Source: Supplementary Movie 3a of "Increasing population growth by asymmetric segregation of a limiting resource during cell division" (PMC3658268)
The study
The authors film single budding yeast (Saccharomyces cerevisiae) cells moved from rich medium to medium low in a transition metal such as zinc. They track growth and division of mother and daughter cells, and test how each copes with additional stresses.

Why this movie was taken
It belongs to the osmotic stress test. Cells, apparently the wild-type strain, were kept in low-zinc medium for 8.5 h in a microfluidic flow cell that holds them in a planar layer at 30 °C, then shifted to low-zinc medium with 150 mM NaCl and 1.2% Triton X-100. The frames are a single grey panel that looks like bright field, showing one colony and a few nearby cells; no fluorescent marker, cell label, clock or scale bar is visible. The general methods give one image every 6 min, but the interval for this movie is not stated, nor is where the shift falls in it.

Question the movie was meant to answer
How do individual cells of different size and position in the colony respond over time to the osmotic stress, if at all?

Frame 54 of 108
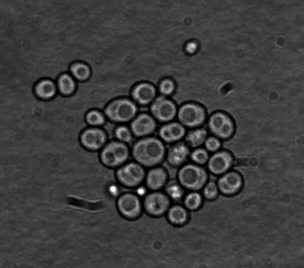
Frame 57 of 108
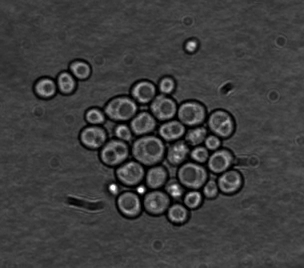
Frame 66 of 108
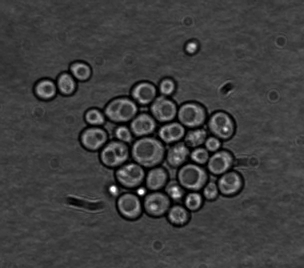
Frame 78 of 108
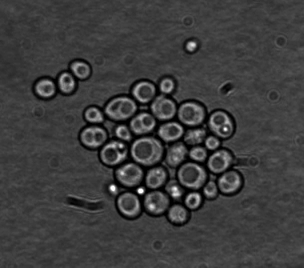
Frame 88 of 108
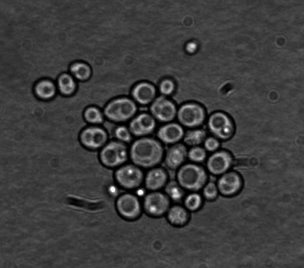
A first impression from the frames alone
Refractile bodies appear in several cells within a shared window, near the start of a growth pause. At frame 54 these cells lack a conspicuous bright body. By about frame 78 five have one, and the bodies persist. Vacuole fission and fusion are unsynchronised, but this change clusters in time across cells that do not all touch. My notes place a pause in area growth from about frame 57 to 88. A shared metabolic switch is therefore possible, storing surplus carbon or phosphate as lipid droplets, polyphosphate or undegraded autophagic material once growth slows. The time link to the pause is only correlation.

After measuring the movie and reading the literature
Lasting bright specks appear inside some stressed yeast
In zinc-limited yeast under salt and detergent stress, 4 of 28 tracked living cells clearly gain one small bright speck that lasts to the end of the film, in two of them apparently inside a vacuole, but what the speck is and what causes it were not tested.

What cannot be settled comes first. No stain, membrane marker, mutant or readable unstressed control exists in these films, so the identity and cause of the bodies are untested. The first reader's shared metabolic switch is not supported.

The bodies themselves are real. Under one rule applied to all 28 tracked living cells, four of the five named cells gain a strong lasting spot. The fifth, below the largest cell, is visible but fails the rule. Two other cells pass, one with several late patches and one while imploding. Dust and a dark rod stay equally sharp, so focus is not the cause.

Timing is softer than claimed. By eye, onsets trickle from about frame 56 to 76; automatic change points lie at 63, 64, 79 and 87. The lower-left cell already had a bright spot at its margin at the start. Adding two later cells, chance gives such a cluster about 6% of the time, before allowing for choosing the window afterwards. Movie 3b, the only other film of this stress, shows similar bodies in six cells by eye, from about frame 28 to 78. The score confirms five, and puts four of these between about 59 and 78. So the bodies repeat, while synchrony is neither shown nor fully excluded.

The growth pause is real but colony-wide: 1.84, -0.19 and 1.30 % area per 10 frames in the five cells before, during and after frames 56-88, against 2.21, 0.43 and 1.98 in eleven other large cells. The slowdown does not differ (P=0.66). Afterwards the five do grow more slowly (P=0.038, uncorrected), which a link to growth would also predict.

In two of the five cells the body appears to sit inside a vacuole. In the upper right cell a dark compartment deforms, a streak crosses it, and a round body is then held there. The cell left of the largest looks similar. In the other three, a body lying over the vacuole fits as well, and a dark-gap measure did not separate them. My best reading, for these few cells only, is dense material taken into or condensing in the vacuole; a lipid droplet is the leading but unproven cargo.

The source paper plots implosion counts only. The nearest paper opened shows lasting droplet gain under strong osmotic stress; droplet uptake by starved vacuoles is also known. What is left is a new setting at mild salt in low zinc. BODIPY, polyphosphate dye and FM4-64, with and without salt and detergent, would decide.

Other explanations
1. Polyphosphate or another condensed vacuolar granule: fits a lasting body in the lumen; against it, D starts at the margin. No stain. About 0.2.
2. Undigested autophagic or nuclear material, or a membrane fragment from vacuole fusion: fits B, where a compartment deforms first; against it, a membrane fragment need not be this bright, and wild-type cells normally degrade such material. About 0.2.
3. Cytosolic droplet or protein deposit lying over a vacuole: fits A, D and E, where no closed dark halo is seen by eye. About 0.25.
4. Shared metabolic switch at the growth pause (first reader): for it, eye-read onsets of five cells fall within about 16-20 frames and 4 of 5 scored onsets in 3b fall late; against it, 10 of 11 other large cells slow down without such a body, slowdown does not differ (P=0.66), and automatic change points spread over frames 63-87. Needs salt-free and growth-controlled films. About 0.1.
5. Focus or display change: static objects unchanged. About 0.03.
6. Early implosion: A-E remain to frame 108 without collapse. About 0.02.

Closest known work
Nearest: PMC13648197 (opened): in budding yeast 1 M KCl or 1.5 M sorbitol raises a lipid-droplet marker, peaking at 3 h and lasting at least 24 h with KCl; BODIPY shows more and larger droplets. Same: lasting bodies under chronic osmotic stress. Differs: high dose, population measure, no zinc limitation or detergent. Left as new: single lasting bright-field bodies in a minority of cells at 150 mM NaCl with Triton in low zinc, and apparent vacuole location in B and C; identity unknown.
PMC5407857 (opened): acute glucose restriction drives droplets into the vacuole. Differs: stress, X-ray tomography.
PMC5462540 (opened): raft-like vacuole domains engulf droplets in stationary phase and nitrogen starvation. Differs: freeze-fracture EM.
PMC6299085 (opened): vacuole fusion internalises membrane fragments, imaged live. Differs: fluorescent transporters, short films.
PMC9282455 (not opened; abstract opening only): hypertonic stress stimulates vacuole fission.

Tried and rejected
Laplacian score: inflated by bright cytoplasmic rims, did not raise E. Fixed onset threshold of 25: fired at frame 1 in many cells. Change-point rule: used for counting cells, but its times lag the eye (C 87 against about 61-70) because it finds the largest rise, not first appearance. Movie 3b score disagrees with eye onsets for b and d (later) and fails f. Dark-gap measure: not diagnostic. Own-onset growth change: A 1.59 to 0.04, B 1.62 to -0.15, C 1.14 to -2.26, D 1.17 to -0.81, E 2.29 to 1.07 % per 10 frames, but most non-body cells also slow. My earlier wording that body cells are the larger ones is dropped: no size difference from 11 other large cells. Tracking of H before frame 20 was empty background. Mother or daughter identity is unlabelled. Searches for zinc-depletion autophagy and bright-field intravacuolar bodies gave no direct match.

